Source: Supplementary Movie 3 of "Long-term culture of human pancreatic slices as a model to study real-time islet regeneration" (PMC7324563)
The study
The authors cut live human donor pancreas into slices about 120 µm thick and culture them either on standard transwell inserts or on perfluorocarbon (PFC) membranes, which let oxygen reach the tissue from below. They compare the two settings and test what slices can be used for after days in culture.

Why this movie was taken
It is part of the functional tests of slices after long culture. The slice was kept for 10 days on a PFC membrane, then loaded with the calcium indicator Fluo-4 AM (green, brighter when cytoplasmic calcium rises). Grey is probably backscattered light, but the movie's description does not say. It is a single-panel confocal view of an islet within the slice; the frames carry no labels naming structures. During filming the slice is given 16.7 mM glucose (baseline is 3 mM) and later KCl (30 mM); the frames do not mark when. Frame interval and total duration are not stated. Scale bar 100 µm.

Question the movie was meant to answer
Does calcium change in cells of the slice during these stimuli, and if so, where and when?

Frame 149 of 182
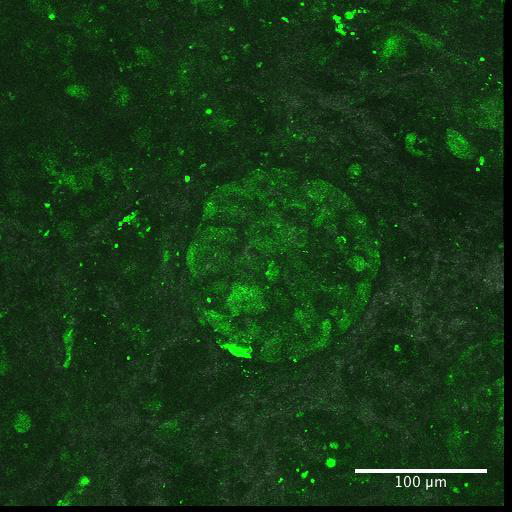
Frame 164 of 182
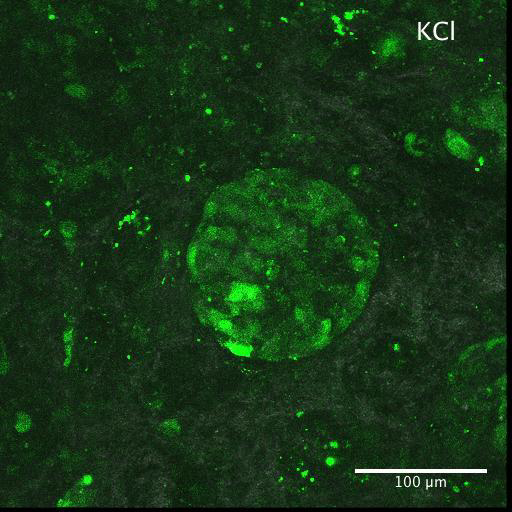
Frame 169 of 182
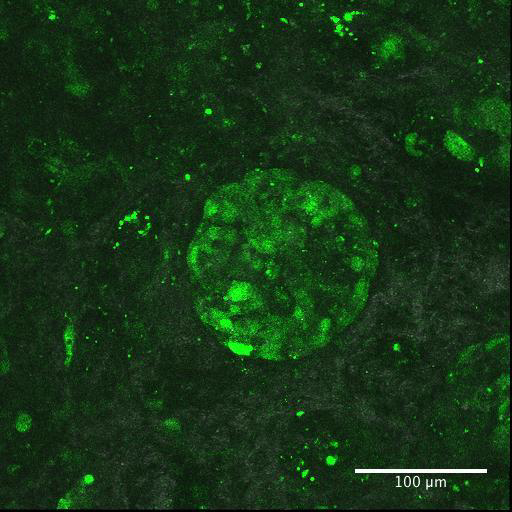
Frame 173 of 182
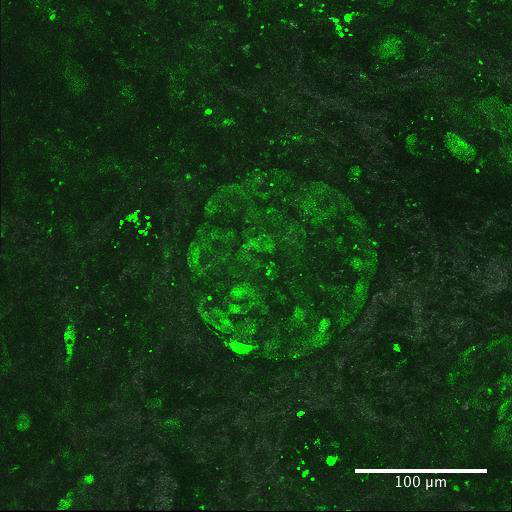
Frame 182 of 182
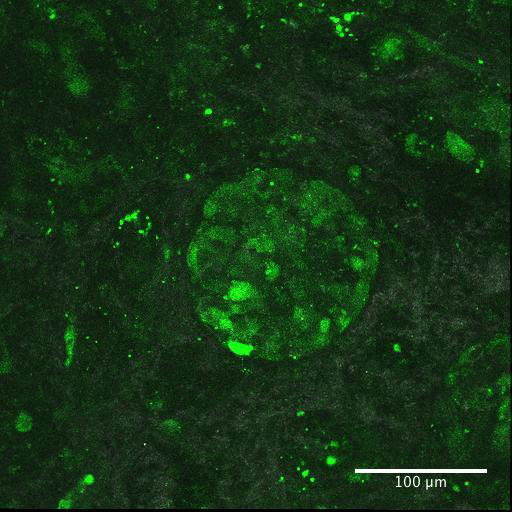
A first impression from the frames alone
The KCl rise is confined to the islet, crosses it in stages, and peaks in some cells after the label has gone. Seen: a lower-left rim cell rises at about frame 157, the lower-left group at about 159, the upper-right interior at about 160, and central cells at 166. The upper-left rim cell peaks at about 170, after the KCl label ends at 168. About 40% of the islet stands above its pre-KCl level, against about 1% of exocrine area. Known: high potassium opens voltage-gated calcium channels in islet endocrine cells, and acinar cells largely lack this response. Inference: the slow order could come from potassium entering a thick cultured slice from one side, from cells that differ in resting potential or channel number, or from weak coupling. The part of the islet that does not rise is as informative as the part that does. A focus shift overlaps this period.

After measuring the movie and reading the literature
Potassium raises calcium in islet cells, staggered
In two of two filmed islets from 10-day-old human pancreas slices, potassium raises average calcium signal in the islet but not in the surrounding tissue, and selected islet spots rise at scattered times; the paper's own figure already shows this for three cells of the main islet.

What could not be tested comes first: there is no tracer, repeated pulse, reference dye or cell-type stain, and I ran no site-level null for the selection of rising sites. Cause and cell identity are therefore inferred.

Potassium depolarises islet endocrine cells and opens voltage-gated calcium channels (established knowledge); acinar cells are not electrically excitable (PMC6046068). In 2 of 2 filmed islets the net signal behaves accordingly: it rises after KCl while the exocrine mean falls. In the main movie the islet mean goes from 49.0 at frame 156 to 56.5 at 170 and back to 50.0. Frame 156 is a dip, and the gain over the level before it is only about 5%. My pixel count is 25% up in islet against 3% in exocrine, not 40% against 1%, and early drift with no stimulus gives 17%.

The stagger is present. Among 25 sites, onsets run from 157 to 171 and 19 peak after the label, against about 10 expected from the search window. Selection and noise widen this scatter. Nothing shows that the rise crosses the islet: onset does not depend significantly on position and neighbours are no more alike than chance.

Focus is the main hazard. Backscatter texture is nearly stable until about frame 163 and again after 171, but changes between. The first rises come before and the decay comes after. At 168-171, exocrine objects brighten and dim (16 and 20 of 85) whereas islet objects only brighten (18 of 38). So focus is unlikely to be the whole cause, but individual traces and the map of non-risers are unreliable.

Movie 4, with little lateral drift, shows scattered onsets in 33 sites, about half peaking after the label, and exocrine tissue that responds only to carbachol. Its spatial test used 26 hand-copied sites that left out some early ones, so it carries little weight. The simplest reading is slow solution exchange plus site differences; the label probably marks the switch, so late peaks are unremarkable.

The paper already contains this. Fig. 3m is the same islet, its KCl panel matches frame about 169, and Fig. 3n plots three cells rising about two minutes after KCl at slightly different times. The text and Movie 4 description report no exocrine KCl response. Scattered activation without regular spatial pattern is published for glucose in mouse slices (PMC3554663). Only a KCl onset map is missing, and this recording is too confounded to supply it.

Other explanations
1) Focus/plane shift. For: backscatter decorrelates from about 163, exocrine objects change both ways, 18 of 38 islet objects rise just then, and early drift gives 17% up in the islet with no stimulus. Against: 3 of 38 islet objects and several sites rise before it; at 168-171 islet changes are 18 up, 0 down; islet mean falls in a nearly fixed plane; Movie 4 repeats with little lateral drift. Sole cause about 7%; shapes the 163-170 traces and the non-riser map, about 80%.
2) Potassium front from one side. For: leading rim cell is lower-left; the Movie 4 test is weak. Against: early sites also in the upper interior and right; no significant plane fit. About 12%; entry in depth is untestable in one plane.
3) Gap-junction spread. For: six upper-left sites share a brief pulse at 169-172. Against: neighbours no closer in onset than chance (p 0.77). About 10%.
4) Spontaneous activity or noise in selected sites. For: selection on rise, no site-level null. Against: net islet mean rises in both movies. Below 5% for the net rise; it likely explains part of the scatter.

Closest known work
Nearest: PMC7324563 itself (opened): same islet and pulse, islet-only response, three staggered traces. Left as new: only an onset map over the islet, which this recording cannot support.
PMC3554663 (passages opened): mouse slices, glucose; scattered activation with 'no regular spatial pattern', median 41 s from first cell to any cell. Differs: mouse, glucose, not KCl.
PMC6046068 (passages opened): acinar and stellate cells give no calcium signal to membrane depolarisation; mouse lobules; same as the exocrine silence here.
PMC6624746 (passages opened): delayed heterogeneous beta cell activation by glucose, with a model.
PMC7843926 (passages opened): human slices, KCl as a viability check of endocrine cells; no order in passages read.
PMC3855743 (passages opened): waves under glucose in mouse slices; no wave found here.
No KCl onset map in human slices surfaced in eight searches, a limited abstract-level search.

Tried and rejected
Pixel fractions as evidence alone: rises and falls both grow with plane drift, including drift without stimulus. Split-half onset check: uninformative, because interleaved pixels are not independent in this video. Sweep from the lower left: correlation, plane fit and neighbour similarity none significant. Clipping of the lower-left rim: no pixel reached 250 in the sampled disk (230,367). Non-rising part as non-responders: rejected, the plane changed during the response.

